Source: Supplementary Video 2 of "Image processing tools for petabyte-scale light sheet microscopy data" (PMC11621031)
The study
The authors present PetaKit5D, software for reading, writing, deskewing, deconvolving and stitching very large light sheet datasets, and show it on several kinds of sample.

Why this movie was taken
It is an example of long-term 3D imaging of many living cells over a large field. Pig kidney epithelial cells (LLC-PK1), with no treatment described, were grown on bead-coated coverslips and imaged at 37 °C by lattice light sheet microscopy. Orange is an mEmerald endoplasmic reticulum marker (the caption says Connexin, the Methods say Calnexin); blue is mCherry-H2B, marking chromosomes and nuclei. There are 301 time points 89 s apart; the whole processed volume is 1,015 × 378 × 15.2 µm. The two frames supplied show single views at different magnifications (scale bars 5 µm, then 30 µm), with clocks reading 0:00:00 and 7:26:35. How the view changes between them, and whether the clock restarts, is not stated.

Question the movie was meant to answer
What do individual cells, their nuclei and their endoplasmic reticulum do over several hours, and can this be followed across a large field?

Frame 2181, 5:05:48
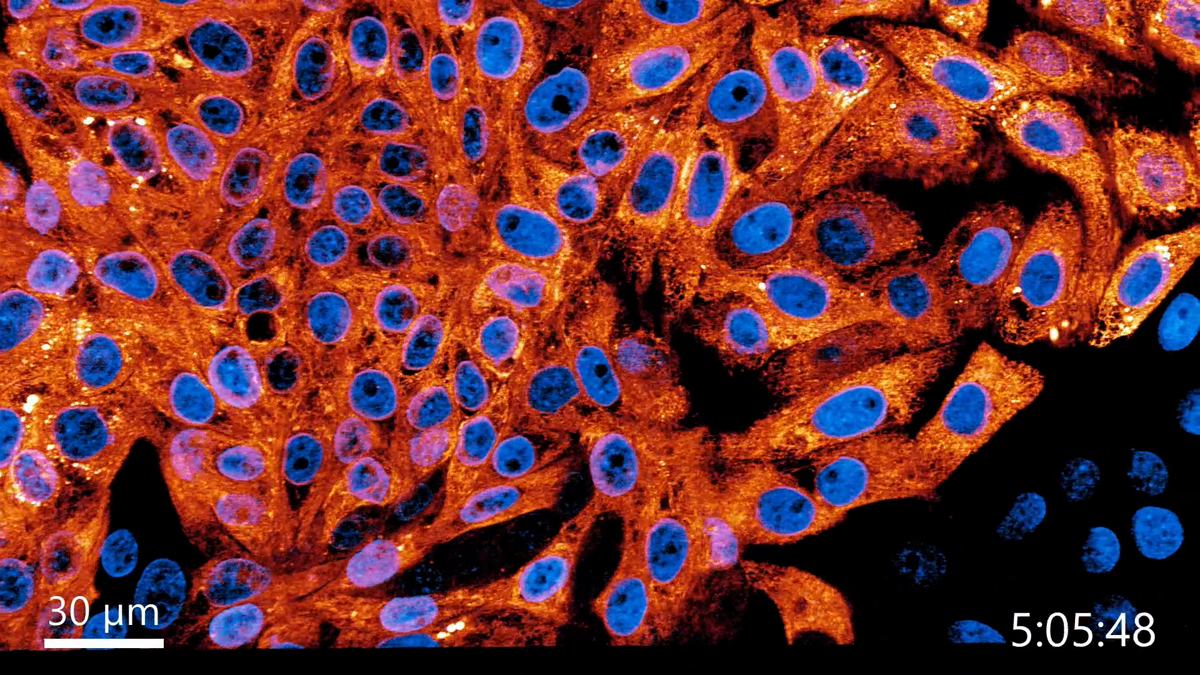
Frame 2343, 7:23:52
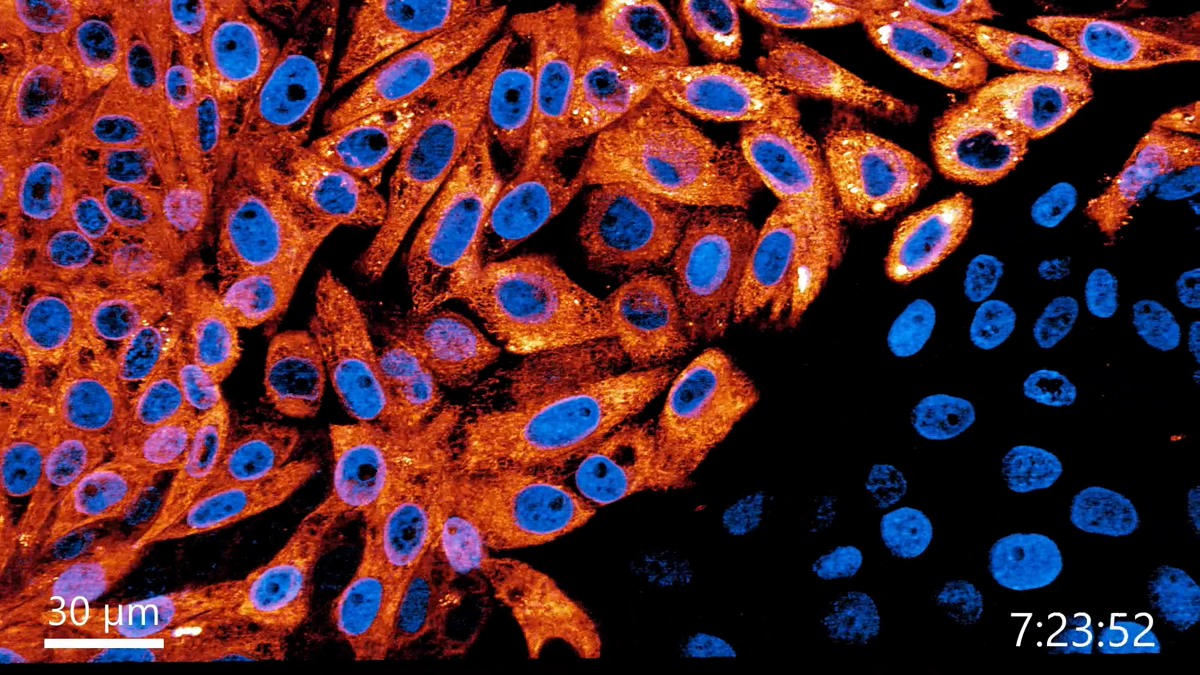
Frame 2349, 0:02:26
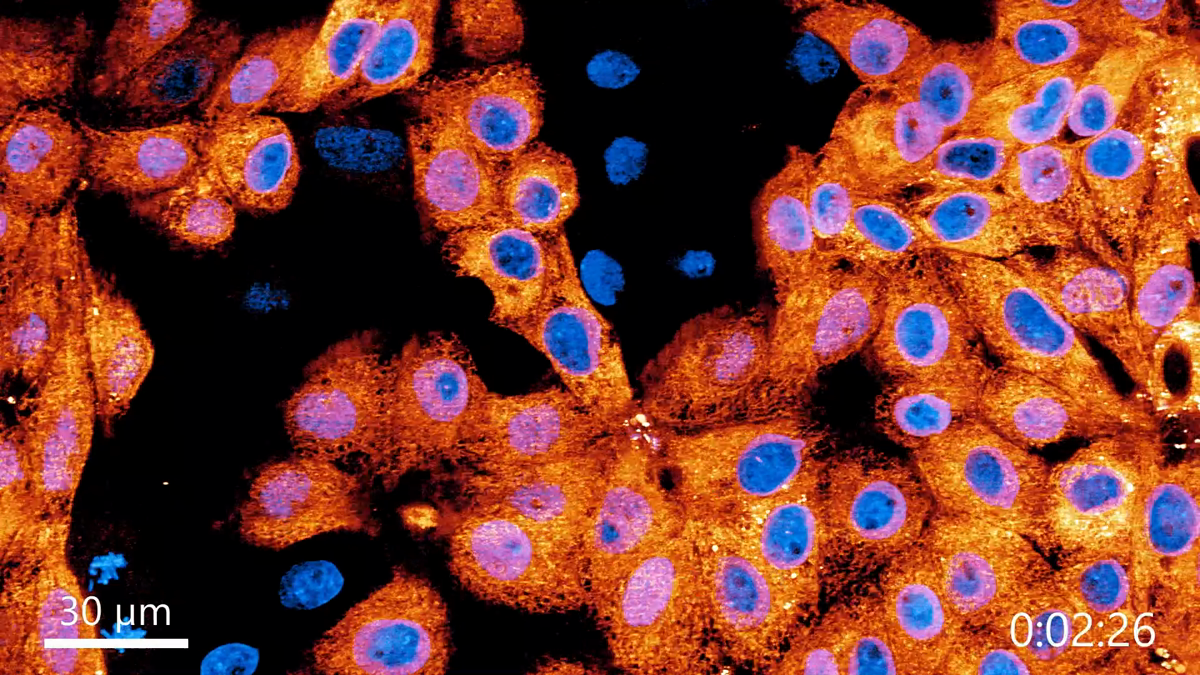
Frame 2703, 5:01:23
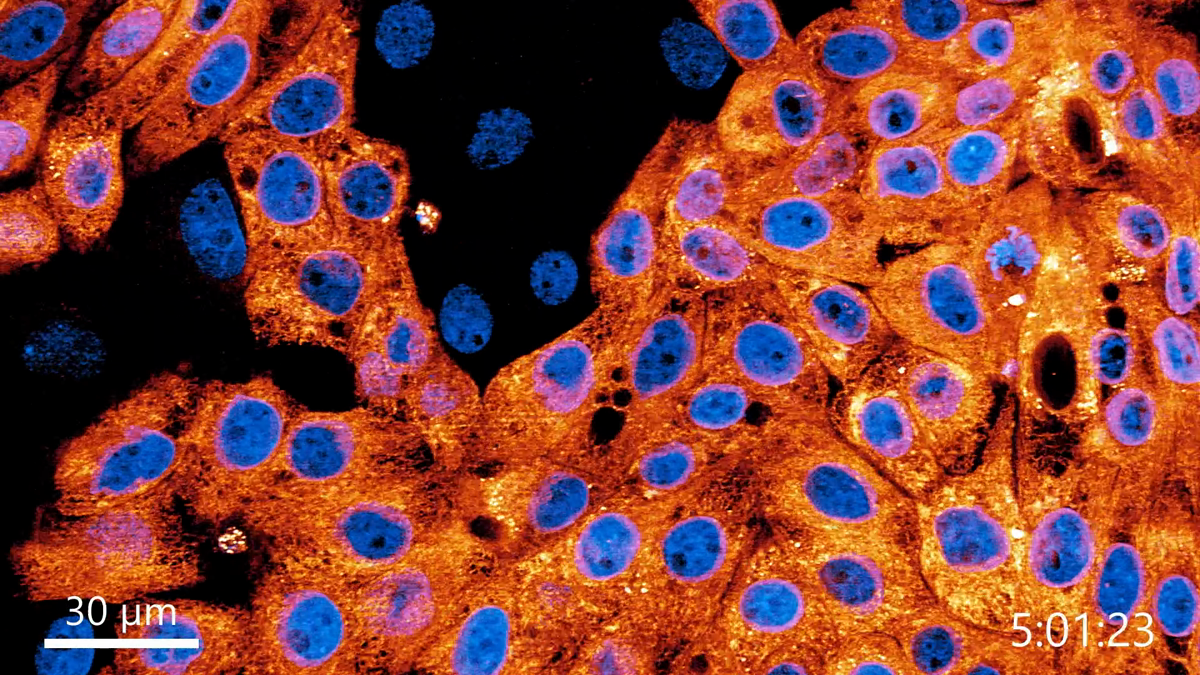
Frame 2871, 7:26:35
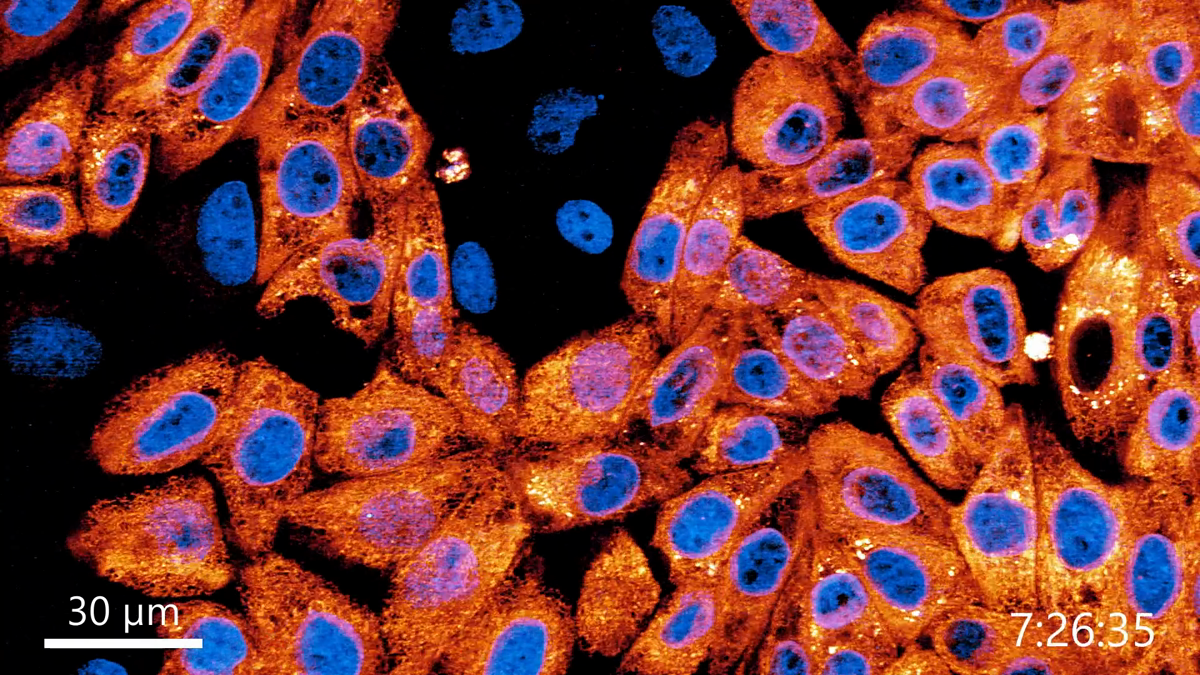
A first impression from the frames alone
Tripolar division whose three daughters later draw back together, two becoming closely apposed. Seen: chromatin condenses in a notched nucleus inside an ER rim (about 1:45), a three-armed plate forms (2:02-2:15) and three sets separate (2:19). At 2:53 three small ER-rimmed nuclei lie roughly 16-18 µm apart. By about 5:10 two are only about 8-9 µm apart, and at 6:18 they touch. All three remain to 7:26. Established: tripolar divisions often distribute chromosomes unequally, and some furrows fail, leaving binucleate daughters. Inference: two daughters may have fused back through an incomplete furrow, which would partly restore chromosome number. Crowding in a narrowing branch could also bring separate cells together. All three surviving at least five hours is notable. The early notch could be normal prophase indentation by centrosomes or a sign of a previously lobed, perhaps tetraploid, nucleus.

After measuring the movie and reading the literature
Three-way cell division; two daughter nuclei later touch
One pig kidney cell splits into three daughters, all still present five hours later, and the nuclei of two of them come back together until they touch; whether those two cells rejoined or were only pressed together cannot be told from this movie.

First, what could not be tested: no membrane or bridge marker exists here, the raw volume is not available after 2:28, and the substitute I used, a gap in the ER between nuclei, failed its control. Re-joining is therefore neither shown nor excluded, and this is one cell.

That cell, at the tip of a narrow labelled strip, divides three ways. Its nucleus is notched in prophase, loses its rim between 1:49 and 1:53, holds a three-armed plate at 2:02-2:15 and separates into three sets at 2:19, with a ring-shaped straggler in the middle. Supplementary Video 3 shows the same cell in 3D. This is no projection error. The authors know it: the text names "the division of a cell into three daughter cells", Fig. 5h plots it to 177 min and the review file calls it unexpected.

The aftermath is not in the parts of the paper I opened. Three of three daughter nuclei persist to 7:26. One of three pairs, upper and left, closes from 15-17 µm to 7.5 µm, touching from about 4:44, and stays within 10 µm. None of two bipolar sister pairs did so: one stayed 17.6-24 µm apart, one was judged by eye.

For re-joining: the upper-left gap disappears at 3:25-3:57, nuclei still 11-14 µm apart, while gaps to the third daughter are still visible. Against it: a contact with an older, separate cell shows no gap in those frames; the gaps to the third daughter vanish too by about 5:00; all three pairs first draw together, as crowding would do; the left nucleus stays 13-15 µm from the third, so the pair does not leave it behind, and the late rise in upper-third distance reflects three nuclei lining up; ER brightness does not converge; and the left nucleus was out of the slice for much of the critical half hour. The upper-left gap was also weak from the start, which fits either incomplete separation or another cell's ER below. I put re-joining at about 47%, crowding at 43%, all three joined at 9%.

Even if true, the kind of event is known. Re-fusion after three-way division is described in confined HeLa, and two of three cells fuse in chrysotile-treated RPE-1. Spontaneous tripolar division with survival and polyploid progeny is reported in untreated MCF10A. What remains is timing in one LLC-PK1 cell. The mechanism, ploidy and any restoration of chromosome number are untested. The authors' raw volume after 177 min is the place to check.

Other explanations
1. U and L stay separate cells, crowded or partly stacked as the strip narrows (about 43%). For: all three pairs draw in; gaps between separate cells can be invisible (U-neighbour 0-0.08 dips); L sits at a different depth. Against: loss of the U-L gap precedes loss of the other two; only U-L touches. Not excluded.
2. All three share cytoplasm (about 9%). For: U-R and L-R gaps also vanish, and L-R dips stay at 0-0.16 for most time points after 5:05. Against: R was parted by a black gap to about 3:23, its nucleus never touches, and U-R dips partly return after 6:22 (0.28-0.84 at most points), though those longer lines may cross background. Not excluded.
3. Not tripolar: two sets plus a neighbour, or a slice effect (<1%). Excluded by a check, by 3D rendering and by Fig. 5h.
4. Splice, drift or camera artefact (<1%). The scale bar changes smoothly, 144-155 px, and neighbours stay trackable.
Cause of tripolarity: a large, perhaps tetraploid parent with extra centrosomes is plausible but untested, and its size rank varied between frames.

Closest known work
Nearest: PMC3382600 (passages opened). HeLa under confinement divide into three or more daughters, which sometimes "re-fuse" before the next cycle. Same: three-way division then apparent re-joining. Differs: imposed confinement, cancer cells.
PMC4891019 (opened): chrysotile-treated RPE-1; a multipolar telophase makes three cells and two fuse. Differs by treatment.
PMC13325660 (opened): spontaneous tripolar mitosis in untreated MCF10A, 99.4% survival, polyploid progeny attributed to cytokinesis failure during or after it; its supplementary live-imaging figure was not opened.
PMC2719800 (opened): 40-67% of CIN cancer cells with multipolar segregation fail to complete cytokinesis.
PMC2289843 (opened): uneven DNA distribution in multipolar divisions.
PMC6721694 (opened): cytokinesis failure and cell fusion feeding multipolar divisions after heat shock.
Left as new: only the timing of gap loss and nuclear contact in one LLC-PK1 cell. One search for LLC-PK1 multipolar division found nothing relevant, which is a weak negative.

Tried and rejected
ER dip as a test of fusion: rejected as proof, because a contact with an older separate cell gave no dip in the same frames. Single centre-to-centre line: same order of gap loss but noisy, e.g. L-R minimum 0.28 at 4:57 between values near 0.95. Perinuclear ER brightness: U, L, R all 166-205 grey levels with no convergence. "U and L travel off together, leaving R": withdrawn; L-R stays 13-15 µm and the U-R rise reflects the three nuclei lining up. DNA content: not measurable from a colour-mapped slice at varying nuclear depth. Frame 2876 is black and ignored.

